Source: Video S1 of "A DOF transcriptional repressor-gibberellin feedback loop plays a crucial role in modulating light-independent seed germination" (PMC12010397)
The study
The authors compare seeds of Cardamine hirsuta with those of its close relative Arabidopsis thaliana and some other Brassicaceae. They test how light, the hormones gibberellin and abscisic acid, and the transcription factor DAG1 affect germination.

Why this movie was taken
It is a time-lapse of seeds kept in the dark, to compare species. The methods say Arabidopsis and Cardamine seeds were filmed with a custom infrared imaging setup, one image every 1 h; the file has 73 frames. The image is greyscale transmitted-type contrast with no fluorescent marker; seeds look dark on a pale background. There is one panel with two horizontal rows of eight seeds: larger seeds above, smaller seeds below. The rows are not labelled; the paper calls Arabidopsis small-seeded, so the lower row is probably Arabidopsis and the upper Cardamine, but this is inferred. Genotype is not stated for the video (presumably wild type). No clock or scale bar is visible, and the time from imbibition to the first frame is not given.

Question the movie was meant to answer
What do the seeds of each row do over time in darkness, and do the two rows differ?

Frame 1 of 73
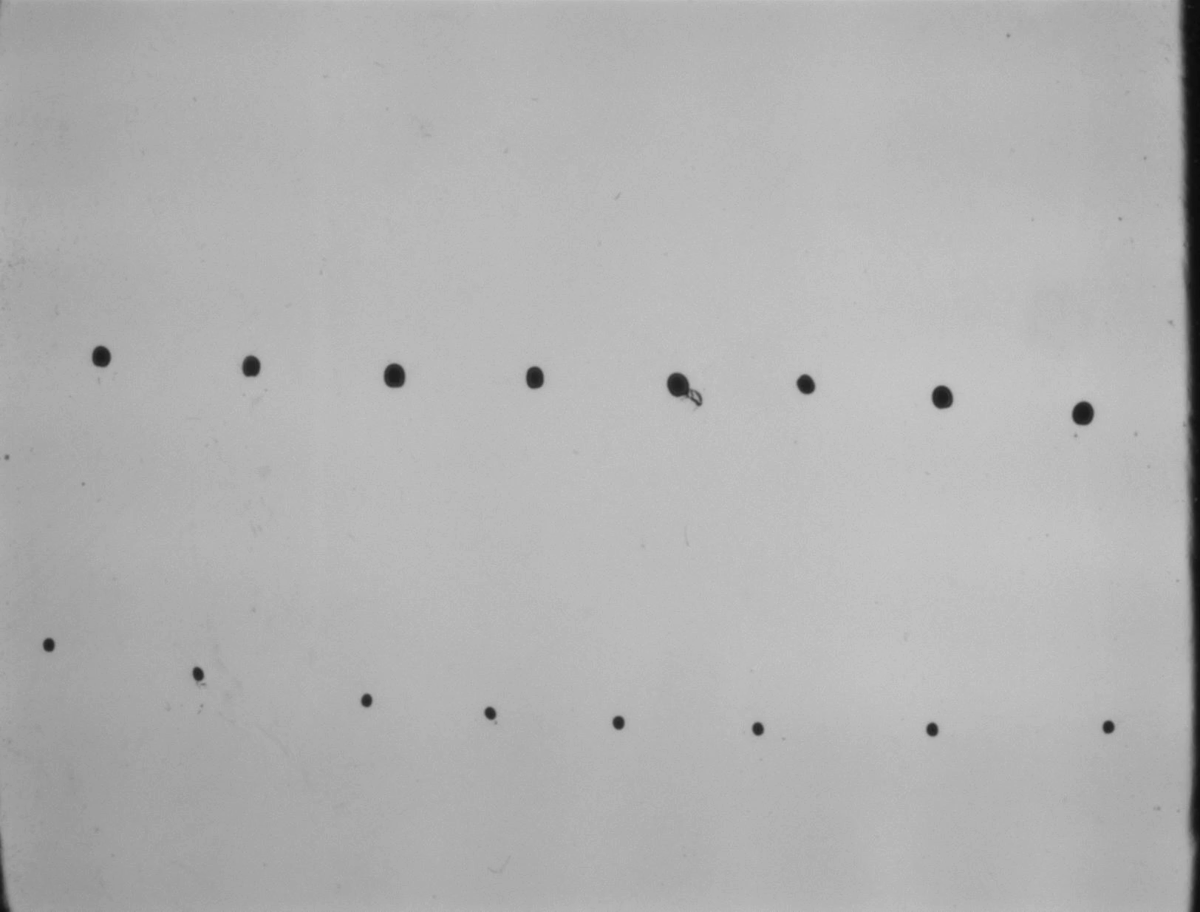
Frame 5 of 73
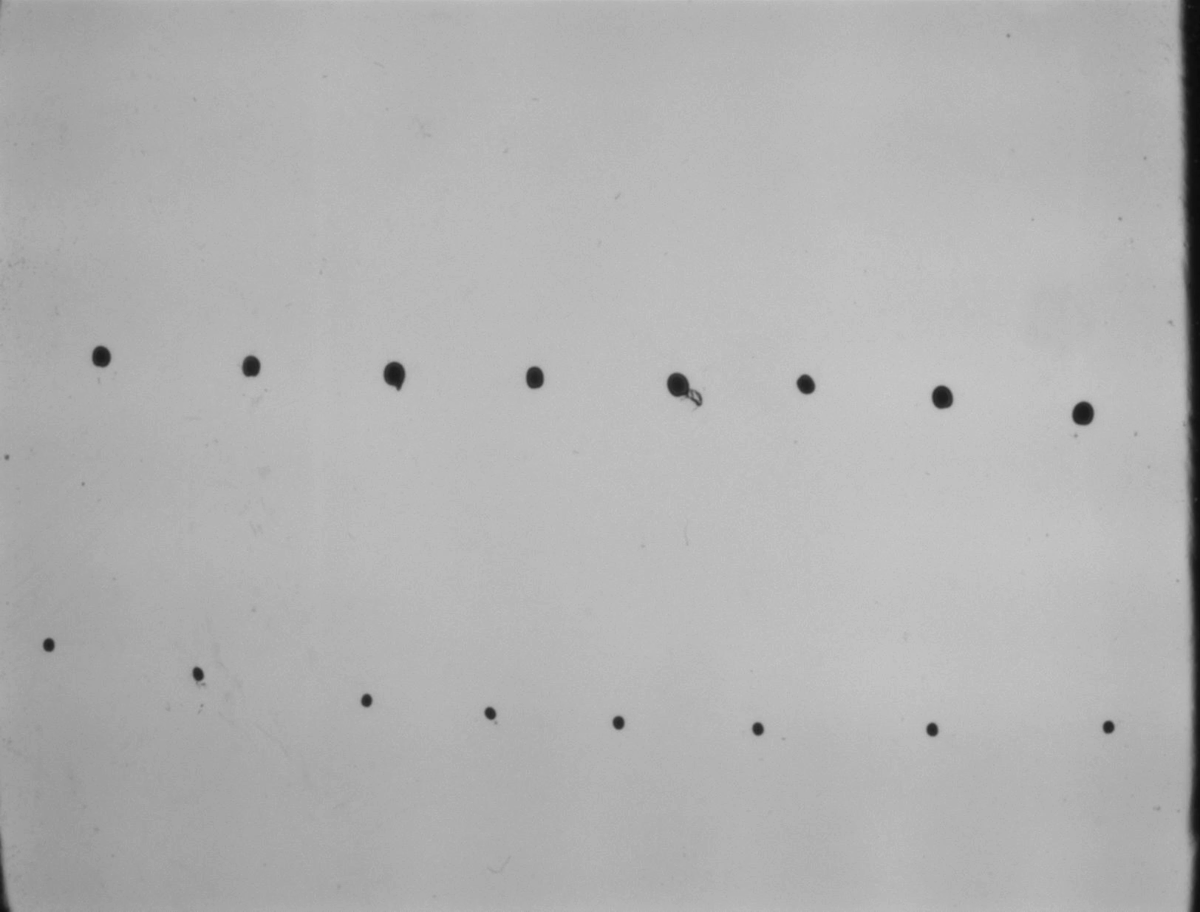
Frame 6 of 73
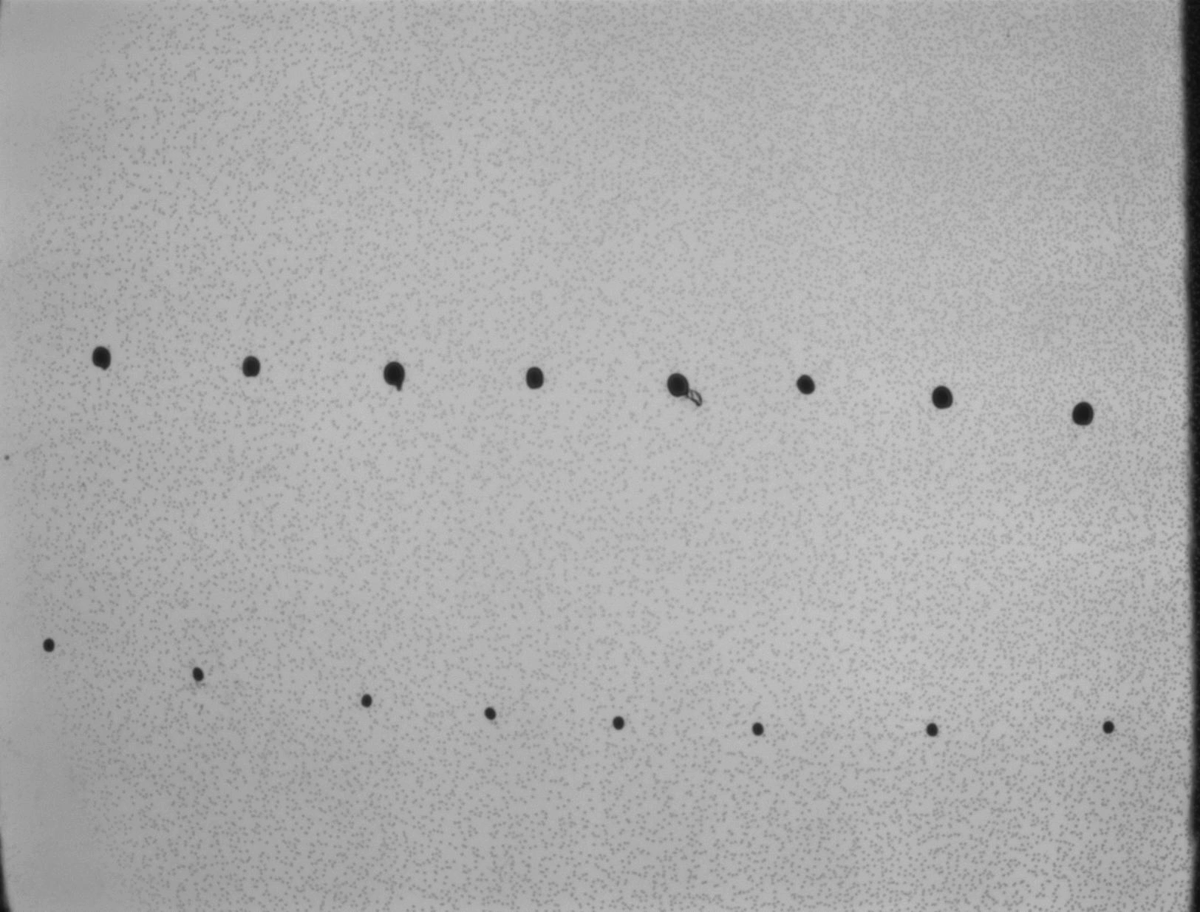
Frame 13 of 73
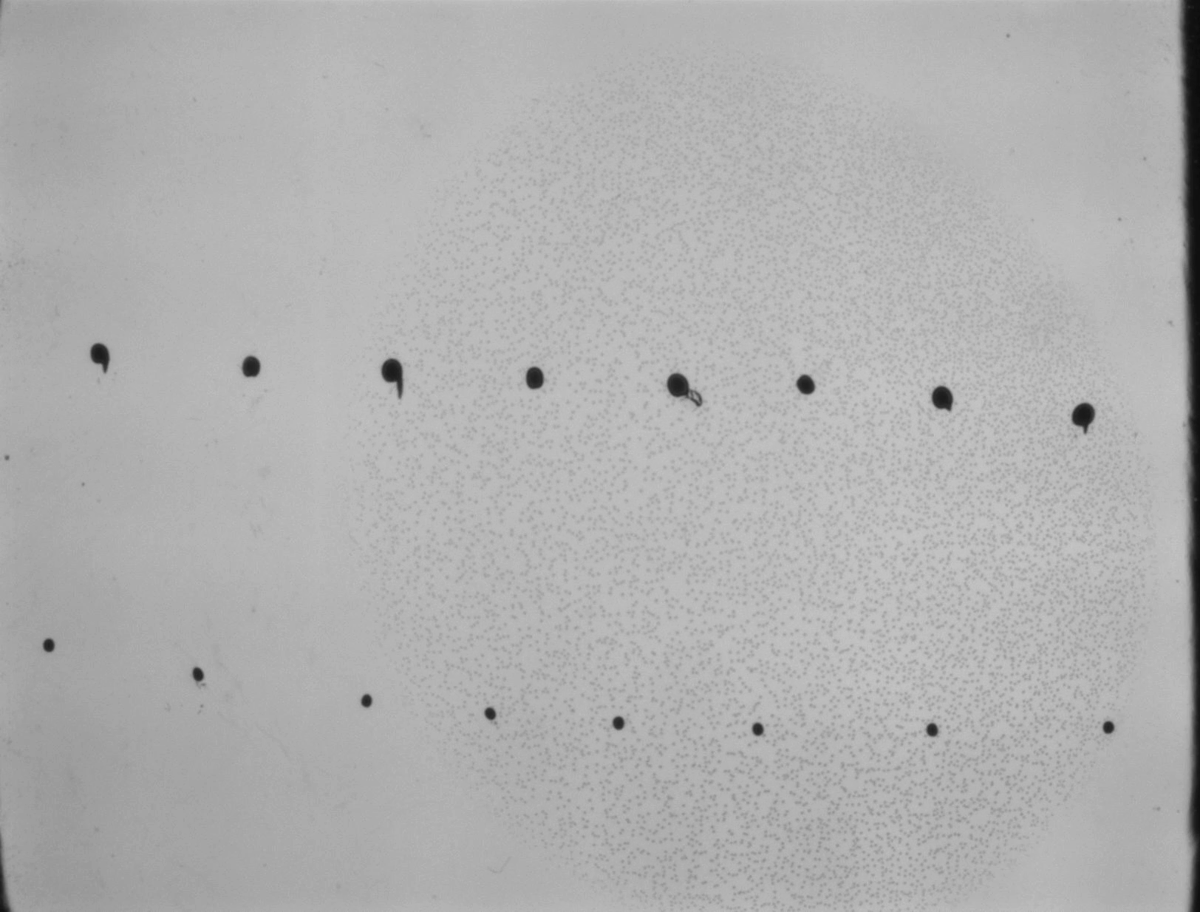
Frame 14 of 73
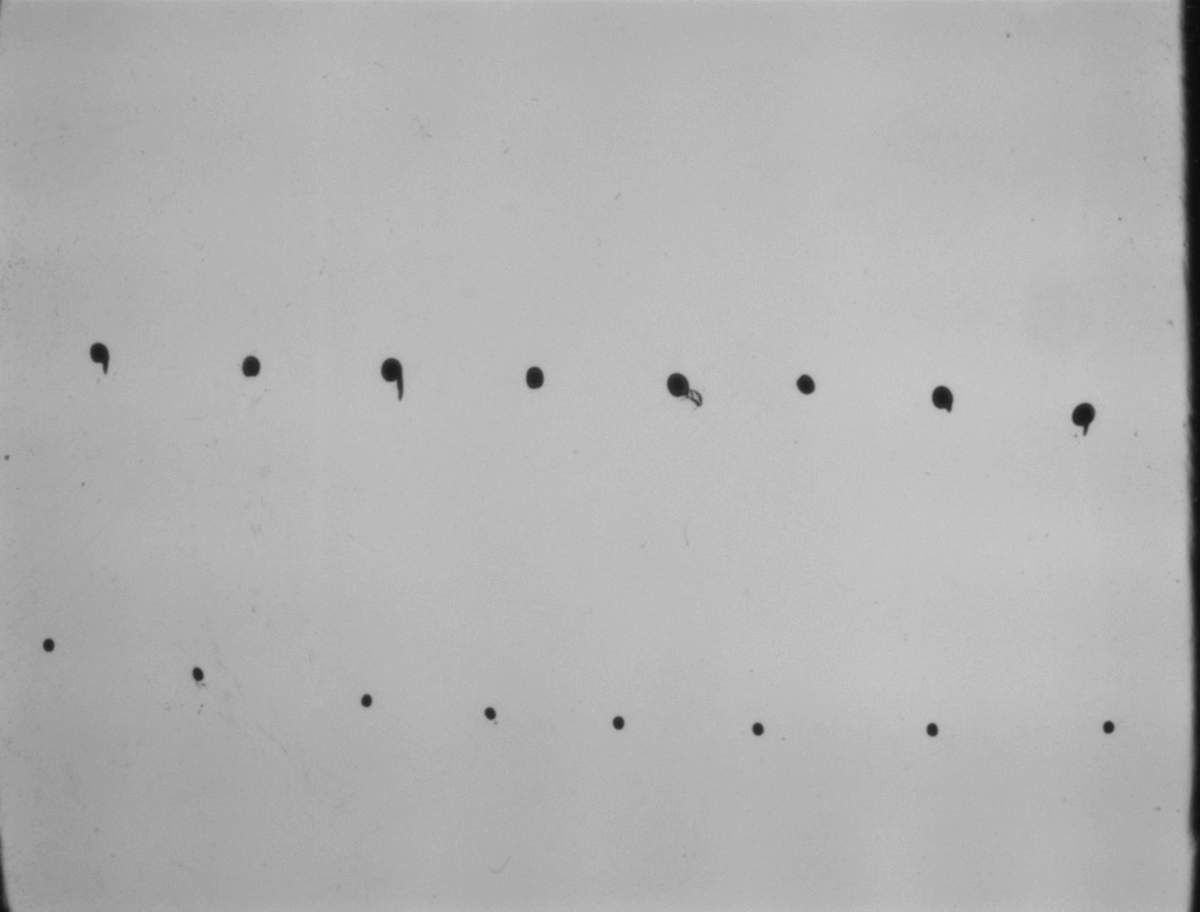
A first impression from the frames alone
Near-complete dark germination in one row, none in the other. Seven of eight larger seeds rupture their coverings and form hooked or arching seedlings, while all eight smaller seeds stay closed ovals for 72 h on the same plate. Row identity (Cardamine above, Arabidopsis below) is inferred from seed size. In Arabidopsis, darkness keeps PIF1 active, gibberellin low and abscisic acid high. A plausible inference is that the larger-seeded species has a weaker link between light and this brake. Poor viability, an earlier light dose and slower germination remain open.

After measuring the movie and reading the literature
Cardamine seeds sprout in darkness; Arabidopsis seeds do not
On one plate kept in the dark, seven of eight large (Cardamine) seeds sprouted while none of eight small (Arabidopsis) seeds did over 73 hourly images, which is exactly what the source paper made the movie to show.

A seed that waits for light keeps its root inside the coat even when wet and warm. This movie asks whether two related crucifers both wait in the dark. The light, viability and far-red controls that would settle the cause were not done on these seeds, so the movie shows a contrast, not a mechanism.

The contrast is firm. Seven of eight large seeds push out a root, from about frame 5 to frame 49; one never does. A second measure agrees, and finds no emergence in any of the eight small seeds. Their small size is not the reason: with the large row shrunk to near the same size, the measure still finds all seven. The seedlings have elongated or arching shoots, clearly hooked in five, as plants grown in darkness do (established knowledge). Condensation comes and goes for 8 hours in every 24 without altering the count. This is one plate, with eight seeds per row.

The supplement names the seeds as Arabidopsis Ws and Cardamine Ox, both wild type; rows are assigned by size. The best explanation is that Cardamine does not need light to germinate and Arabidopsis does. Dead or slow Arabidopsis seeds and stray light are the rivals. The paper's counts on other seeds speak against them: Arabidopsis germinates fully in light and not at all in dark to 120 hours, Cardamine reaches 100% in dark by 72 hours, and far-red after red does not stop it. The single failing Cardamine seed sits slightly below that 100%, within what eight seeds allow.

The reader's mechanism is only partly right. In Cardamine, gibberellins are mostly equal and abscisic acid equal in light and dark, and forcing gibberellin breakdown halves dark germination. But the early part of the Arabidopsis-type brake still responds to darkness: ChPIF1 and DELLA transcripts are higher there. DAG1 differs in its regulation, low in imbibed Cardamine and rising in Arabidopsis. Yet Cardamine DAG1 still restrains germination, and placed in Arabidopsis dag1 mutants it returns dark germination from about 20% to none. DAG1 therefore tunes the process and is not shown to cause the species difference.

I tested whether bigger Cardamine seeds germinate sooner; they do not measurably. A daily growth rhythm was seen in some seedlings but not others, and is not claimed.

This is the result the movie was made to show: it is the title of Video S1, it is plotted in Figure 1C, and light, far-red, paclobutrazol and abscisic acid tests of the kind proposed are already there. It is sound, and not new.

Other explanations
1. Dead or unusually dormant Arabidopsis seeds on this plate: not excluded by the movie; no viability test. Against: other Arabidopsis seeds reach about 100% in light and 95% after red. Likelihood 0.04. 2. Light leak or light dose before imaging driving Cardamine: against, elongated hooked shoots, 0/8 Arabidopsis on the plate, and Cardamine germinating after R-FR. Likelihood 0.02. 3. Arabidopsis only slower: against, 0% to 120 h in dark, while it is the faster species in light at 36 h (57% v 27%). Below 0.01. 4. Alternating temperature helping Cardamine only: droplets 8 h in each 24 h resemble the 16/8-h, 24/21 C growth-chamber cycle, but that Methods line describes growing conditions and the link is inferred. Both rows share it, and seed 3 emerges before the first droplets. Likelihood of contributing 0.03-0.05. 5. Seed size as the cause: the paper cites the general trend, but two species cannot separate size from lineage; within Cardamine rho -0.33 to -0.45, exact p 0.27-0.43, n=8. Cannot be tested here. 6. Artefact (droplets, focus, resolution): against, the shrunken positive control. Below 0.01.

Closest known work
PMC12010397 (opened; the source): same movie, species, result and explanation. Left as new: nothing about the finding; only the per-seed onset frames are extra numbers. PMC12329165 (opened in passages): Aethionema arabicum CYP, another Brassicaceae, germinates in dark; differs in that light inhibits it, through phyA. PMC11598319 (opened in passages): Cardamine Ox and Arabidopsis Col germinated and grown 7 days in dark after stratification; measures hypocotyls, not germination fraction. PMC13250292 (abstract only): Cardamine impatiens dormancy cycling with temperature. PMC8964797 (abstract only): ERF55/58 and PIF1 in Arabidopsis light germination. Merai et al. 2019 was not found by search and not opened; known through citations.

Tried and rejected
(a) Hidden swelling of small seeds: none; area falls 8-17%, length changes at most 0.48 px upward. The cause of the fall is unknown. (b) Larger Cardamine seeds germinate sooner: looked likely from raw areas, failed (rho -0.33 to -0.45, p 0.27-0.43). (c) Shoot growth slows in the third droplet period: seeds 1, 3, 7 and 8 slow in frames 54-61 compared with 38-53 and 62-72, but seeds 5 and 6 do not; one usable cycle, not claimed. (d) Duplicate or spliced frames: none identical. (e) Droplet texture statistic after about frame 60 is invalid, because a seedling enters the patch; the last switch-off comes from mean intensity and frame difference. (f) First large-row crop cut off several seeds, not used for scoring. (g) A small-seed null caused by poor resolution: rejected by the shrunken large-row control, 7/8 still detected.

